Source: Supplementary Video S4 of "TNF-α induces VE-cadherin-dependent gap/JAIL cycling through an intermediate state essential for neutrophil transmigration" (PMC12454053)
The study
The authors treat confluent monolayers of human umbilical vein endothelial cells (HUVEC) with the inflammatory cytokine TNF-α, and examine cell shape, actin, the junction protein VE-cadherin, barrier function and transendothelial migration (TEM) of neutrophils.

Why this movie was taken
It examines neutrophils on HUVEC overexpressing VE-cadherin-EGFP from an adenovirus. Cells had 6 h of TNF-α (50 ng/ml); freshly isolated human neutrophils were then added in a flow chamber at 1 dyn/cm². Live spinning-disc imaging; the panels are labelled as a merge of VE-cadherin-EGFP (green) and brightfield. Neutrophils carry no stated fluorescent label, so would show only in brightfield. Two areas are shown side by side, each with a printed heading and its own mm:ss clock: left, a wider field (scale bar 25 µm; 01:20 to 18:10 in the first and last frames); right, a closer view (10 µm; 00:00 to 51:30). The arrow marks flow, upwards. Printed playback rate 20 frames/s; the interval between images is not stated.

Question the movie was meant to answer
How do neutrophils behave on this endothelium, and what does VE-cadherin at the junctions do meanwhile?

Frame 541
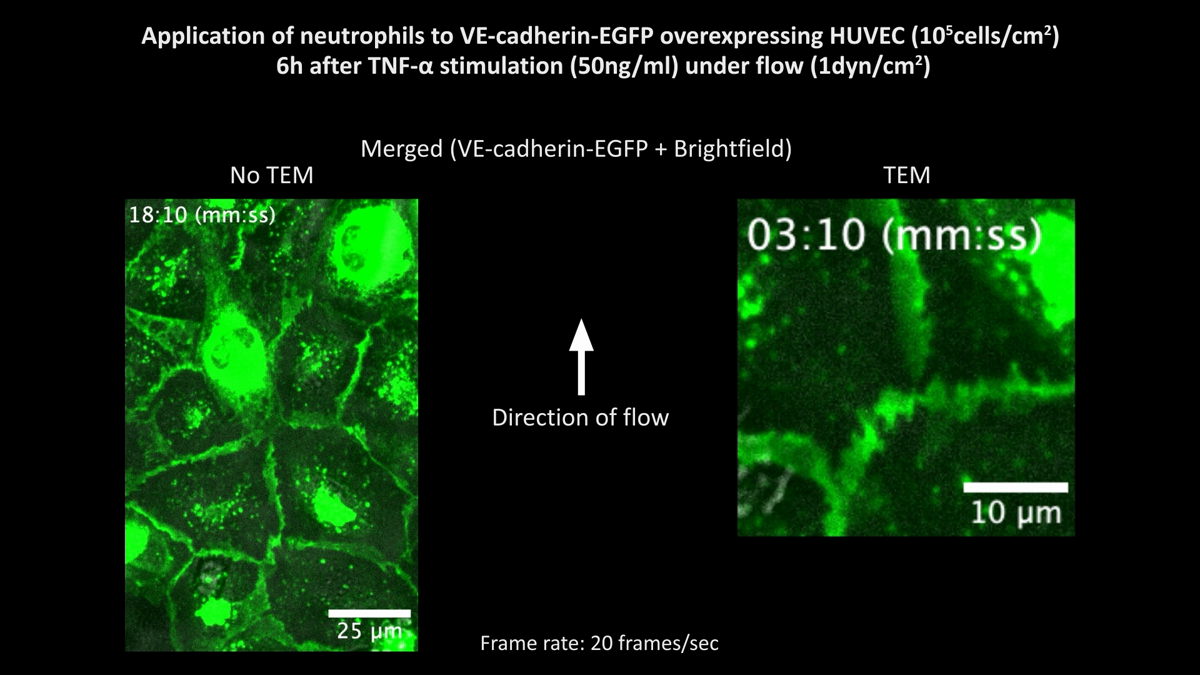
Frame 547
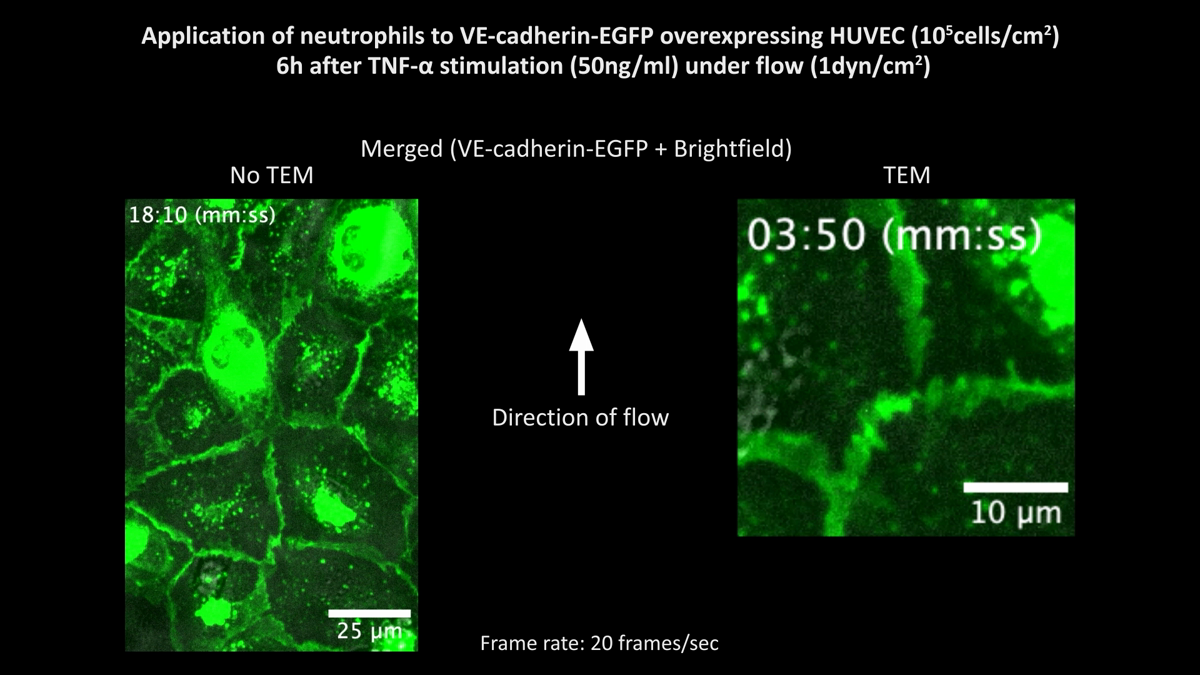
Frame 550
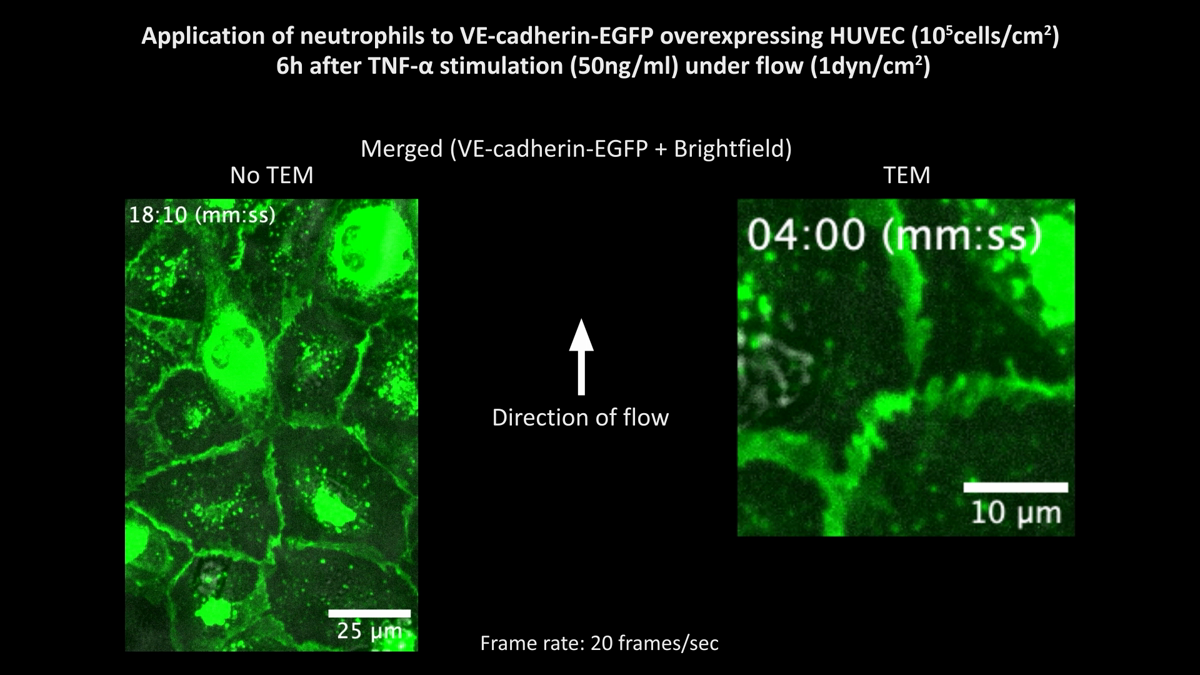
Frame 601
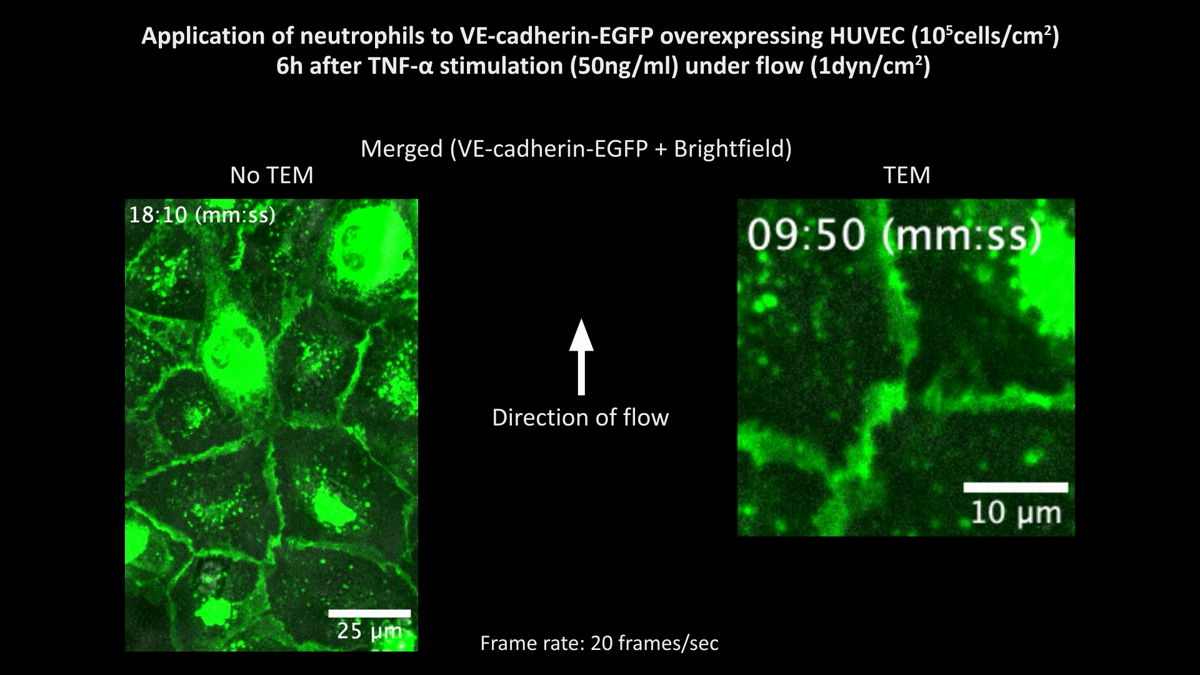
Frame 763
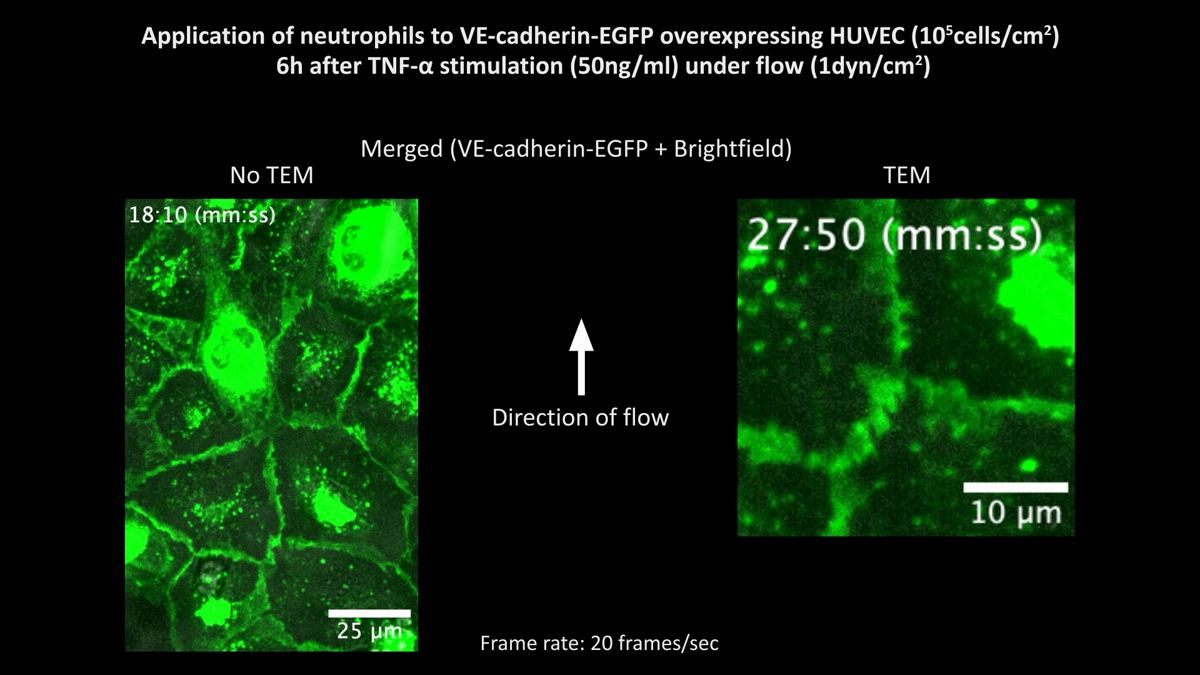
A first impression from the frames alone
The same arm of one three-cell corner opens and closes repeatedly before any neutrophil uses it. Seen: VE-cadherin on the right-hand border ends 1.5-2 µm short of the link by 08:40-09:50, nearly rejoins at 14:00, is apart again at 15:30-24:30, is largely filled by a lacy patch at 26:10-27:50, and is apart again at 29:30-30:10. The link and upper border stay joined throughout, so only one of three arms disconnects. Known: junctions turn over through actin-driven overlap and retraction, and three-cell corners are often favoured crossing sites. Inference: this corner may be a recurrent weak point with an opening cycle of several to about ten minutes, making passage depend on when a neutrophil arrives. The upper-left cell keeps an unbroken outline, so the weakness may belong to contact between the two right-hand cells. A VE-cadherin space is not proven to be an open hole.

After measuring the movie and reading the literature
One junction corner thins repeatedly before a crossing
At one corner between blood-vessel cells, the adhesion protein along one border thinned twice and was only faintly refilled before a neutrophil crossed there, which looks like a single example of the gap-and-repair behaviour the authors already describe.

The strongest caution comes first: this is one corner in one movie, with two thin episodes and one crossing, and the arm barely 'closes'. At a strict threshold a gap is visible in 26 of 28 frames called refilled before 28:20, and in 23 of 25 frames even before the first opening.

At a lower threshold the reader's sequence is there. I measured the weakest VE-cadherin signal joining the right border to the short link. It was low in 23/23 frames at 08:40-13:40, recovered in 7/7 at 14:00-15:20, was low in 33/33 at 16:30-23:40, and recovered in 12/21 at 23:50-28:20. It was low again once focus returned at about 30:10. The order survives four normalised threshold settings. Border controls stayed above threshold, and blurring open frames did not create a refill in any of 19. A weak correlation with image detail and background (both 0.34) and possible local movement in depth remain.

Three details were wrong. The upper border was the weaker arm in the first five minutes and later thinned and refilled too, so the weakness is not limited to contact between the two right-hand cells. A neutrophil had already touched the gap at 23:00, in a single kept frame, without crossing. No cycle length is supported.

Timing of passage cannot be tested. Both contacts with the gap occurred while it was open, one without crossing and one with. The two panels are one field, so the left panel is no independent control, and its labelled neutrophil passed several micrometres away. Comparison with other corners was inconclusive.

The likely explanation is ordinary gap/JAIL activity, in which small lamellipodia refill sparse VE-cadherin. That is inferred: no actin or membrane label is present, and a VE-cadherin space is not a proven hole. The source paper makes this its central claim, says rare crossings in overexpressing cells occur at small gaps, and arrows this very gap at 30:00 in Fig. 5e. It also says overexpression blocks the cycling and shows reduced displacement in Fig. 4h, so persistence here is a mild exception, which the paper partly acknowledges. The nearest outside study counted spontaneous corner gaps in VE-cadherin-GFP HUVEC, using a 3 µm criterion these early episodes would not meet.

What is left is a time course the figure skips: faint, repeated thinning at one corner before one crossing. No other movie carries VE-cadherin, so it could not be repeated.

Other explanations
(a) One long, incomplete separation with fluctuating faint membrane overlap, rather than cycles. For: at threshold 100 a gap is present in 26/28 'refill' frames before 28:20, and in 23/25 frames even before the first opening. Against: the 20-30 unit rises exceed noise of 5, and 0/7 frames are below 80 in refill 1. Probability about 25%.
(b) Focus or brightness artefact. For: two whole-field dips, and rho 0.34 with fine detail and with background; single plane. Against: blur does not create a refill (0/19 frames), and border controls did not switch together with the arm (rho 0.13 and -0.13, not significant; lower-left 0.24, p=0.02). Small local z movement is untested. Probability about 8%.
(c) Neutrophil-driven opening. Against: no neutrophil signal at the gap at either early onset; the only contact detected before 30:00 was at 23:00, with the gap already open. Probability about 2% for the early openings; at 32:10-35:00 the neutrophil coincides with widening to about 3-3.8 µm.
(d) A regular cycle that sets when passage is possible: not supported. Two episodes, no periodic peak; contacts were one brief non-crossing and one crossing, both with the gap open, and none with it closed, so dependence on timing cannot be tested.

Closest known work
Nearest: PMC12454053 (source, opened): same corner, gap before crossing, same mechanism proposed; lacks the 00:00-30:00 time course. Nearest outside: PMC6497229 (opened, passages): VE-cadherin-GFP HUVEC, spontaneous gaps preferentially at vertices, frequency and lifetime counted, gaps at least 3 µm with a closure before and after, 3 min interval, no extravasating cells. Differs: here about 1-2 µm thinning, 10 s images, TNF-α, overexpression and a later neutrophil crossing. This corner's early episodes would not meet their 3 µm criterion.
Others opened in passages: PMC8437435, dynamic membrane protrusions mark exit sites before neutrophils adhere; PMC7815704, JAIL close spontaneous gaps; PMC12053001, JAIL as repeatedly appearing protrusions that close crossing gaps; PMC11294460, 84% of dendritic-cell crossings at multicellular junctions. Abstract only: PMC8121105, T cells at brain tricellular junctions.
Left as new: only the time course of this one corner before its crossing.

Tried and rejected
Regular cycle: rejected. Full closure: rejected at the strict threshold. Right-arm-only weakness: rejected. Focus as sole cause: blur test negative, though the weak correlation remains.
Other corners of the wider field: inconclusive. Fraction of frames with relative minimum below 0.4 was 37% for the target right arm, but 53% for the same corner's upper arm, and 0-14% for seven arms at other corners. Arrow overlays and neutrophils corrupt some traces and resolution is about three times lower, so I do not claim this corner is special.
Timing test with the labelled non-crossing neutrophil: it passed the crop before the right arm parted but several µm away by eye, so it never tested the corner.

